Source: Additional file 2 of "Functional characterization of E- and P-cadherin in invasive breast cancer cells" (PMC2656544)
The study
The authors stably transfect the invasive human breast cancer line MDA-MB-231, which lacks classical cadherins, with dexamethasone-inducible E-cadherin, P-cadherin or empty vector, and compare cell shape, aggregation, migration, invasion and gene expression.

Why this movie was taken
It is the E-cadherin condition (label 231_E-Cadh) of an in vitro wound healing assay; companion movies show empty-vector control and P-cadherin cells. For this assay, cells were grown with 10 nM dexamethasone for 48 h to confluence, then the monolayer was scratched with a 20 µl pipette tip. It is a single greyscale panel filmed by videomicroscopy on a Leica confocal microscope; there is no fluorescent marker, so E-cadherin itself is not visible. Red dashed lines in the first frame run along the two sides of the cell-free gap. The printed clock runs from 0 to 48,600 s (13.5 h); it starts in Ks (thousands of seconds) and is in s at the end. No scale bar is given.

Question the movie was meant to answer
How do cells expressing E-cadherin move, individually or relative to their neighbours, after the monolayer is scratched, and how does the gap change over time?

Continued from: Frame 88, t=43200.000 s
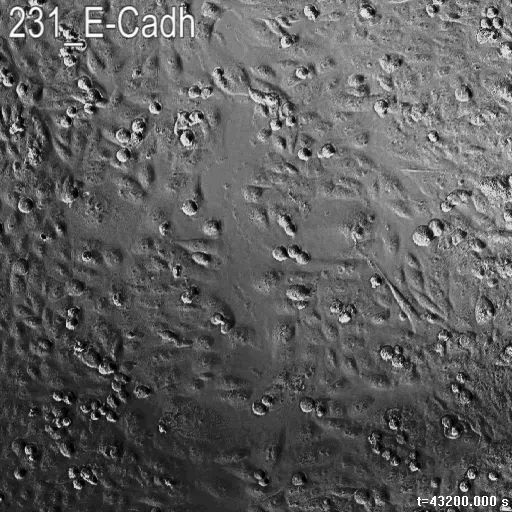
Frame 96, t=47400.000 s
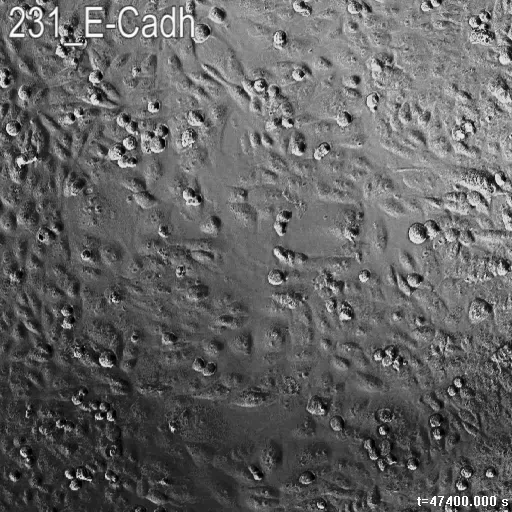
The ragged sheet's bodies are catching up with their lamellipodium, narrowing the middle of the wound. Several flat edge cells there move toward an almost stationary opposite margin, and their front becomes hard to distinguish. This fits traction following protrusion; the smooth strip left between nuclei may be thin lamella or bare substrate, so full closure is uncertain.

The bridges become more sheet-like. The upper bridge stretches into slanting spindles that still end at the cell cluster. In the next bridge down, the paired bodies flatten, and in the lowest a rounded pair gives way to a flat cell lying across the wound. Respreading probably restores contact area and traction, though E-cadherin junctions remain unproven.

Division continues in the straighter sheet: a round edge cell becomes two-lobed, and another that rounds near the bridges later becomes a pair. Farther back, two smooth spheres become about four bodies. In the loosened region, the long spindle shortens as a cell rounds nearby. No cell clearly escapes.

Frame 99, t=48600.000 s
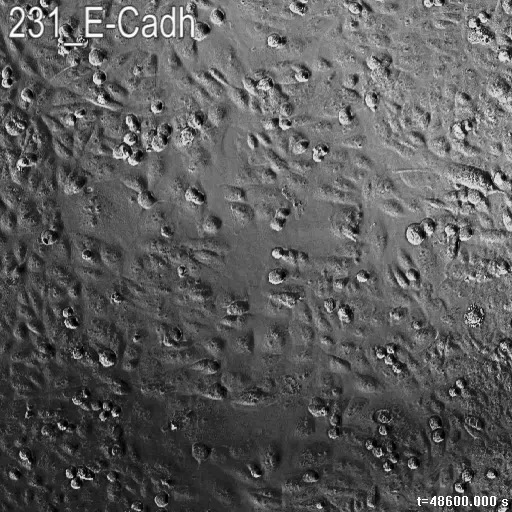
By 13.5 h the cells have turned an open wound into a bridged gap about a tenth of its starting width, though in this last 20 minutes rounding and respreading outpace closure. The bridges hold, and ragged-side bodies midway creep slightly gapward. In the bridge below them, a flat cell that came from the straighter margin becomes raised, probably losing traction. The smooth strip higher up remains, so complete closure isn't shown.

Division continues. Far behind the ragged margin, a sphere splits within ten minutes and its daughters then sit in one broader outline; a round cell low in the ragged sheet also becomes two. Near the lower straighter front, an earlier pair flattens, returning spreading cells to the sheet. Other flat cells round up, two with thin tails resembling retraction fibres. Deep in the ragged sheet, a large cell that has stayed round for almost seven hours without dividing becomes rough all over within ten minutes, probably blebbing, perhaps in apoptosis.

Overall, cells advanced as loose groups with changing leaders and no lasting escape. That fits flexible E-cadherin cohesion, but attributing it to E-cadherin requires comparison with empty-vector cells.

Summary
Cells at a scratch edge extend actin-driven lamellipodia into free space, then probably use new adhesions and myosin to pull their bodies forward. For the first 1.5 h (to 5,400 s), protrusion outpaced travel and lamellipodia repeatedly collapsed and regrew. Bodies on both margins were creeping gapward by 7,800 s, the straighter side steadily and the ragged side in faster bursts (13,200–21,600 s), with front rows moving more than cells behind. Leaders changed as cells advanced, stalled or rounded. The gap fell to about half its starting width by 21,600 s, a quarter by 33,000 s and roughly a tenth by 48,600 s, slowing after about 29,000 s. The sheets had apparently met low in the wound by 36,600 s and near the top by 40,200 s; at the end only uncertain smooth strips remained between bridges. Many cells rounded throughout: some divided and respread, others apparently lost and regained adhesion, and a few stayed round for hours. E-cadherin may have supplied flexible cohesion, but its junctions were never visible.

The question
The cells move as loose groups. Neighbours advance in a common direction but at unequal rates, change spacing and protrude on separate schedules (7,800 and 21,600 s). Individual leaders move ahead, yet none escapes for long. The nearest case is a straighter-side cell low in the wound that had no visible link to its sheet for about half an hour (34,800–36,600 s) before a tail reached back and others closed in. Both margins close the gap unevenly, the ragged one travelling somewhat farther, until bridges nearly span it (36,600–48,600 s).

The movie answers how the cells move and how the gap changes fairly clearly, except for final closure. In the companion empty-vector movie, spindle-shaped cells lie spaced apart and several stand alone in the gap; its legend calls this single-cell infiltration, whereas the P-cadherin legend reports collective clusters. That contrast supports a cohesive role for E-cadherin, but one field per condition and invisible junctions leave it unproven.

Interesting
1. Edge cells often round up, and rounding coincided with a local pause: midway along the ragged margin, bodies advanced about three quarters of a round cell's diameter per hour at 25,800–28,800 s, under a tenth at 33,000–40,200 s as several rounded and divided, and about a third again by 43,200 s. Mitotic entry dismantles focal adhesions [PMC9106588], so rounding may interrupt traction. I am confident some rounding is mitotic, but unsure that it causes the pause, because the opposite margin kept creeping with rounded cells too. A histone reporter, adhesion marker and traction microscopy, with and without cell-cycle arrest, would test this.

2. A region behind the ragged margin loosened from 15,600 s, with aligned spindle cells and thinly covered space (21,600 and 33,000 s). Migration may stretch weakly coupled cells, perhaps where E-cadherin is low. The loosening is fairly clear; its cause is a guess. Staining E-cadherin and catenins after filming, or imaging tagged E-cadherin, could link cohesion to loosening.

3. Several oversized round cells broke into lobes and then drew together: one at 27,000–28,800 s, a very large one beside the loosened region at 39,000 s that ended as two unequal bodies by 41,400 s, and two more at 40,200 s. This might be multipolar division of polyploid cells with regressing furrows; regression of cytokinesis is a known route to multinucleated cells [PMC4891019]. Confidence is moderate to low because strong blebbing can look similar. Live chromatin and tubulin markers with a caspase reporter would distinguish them.

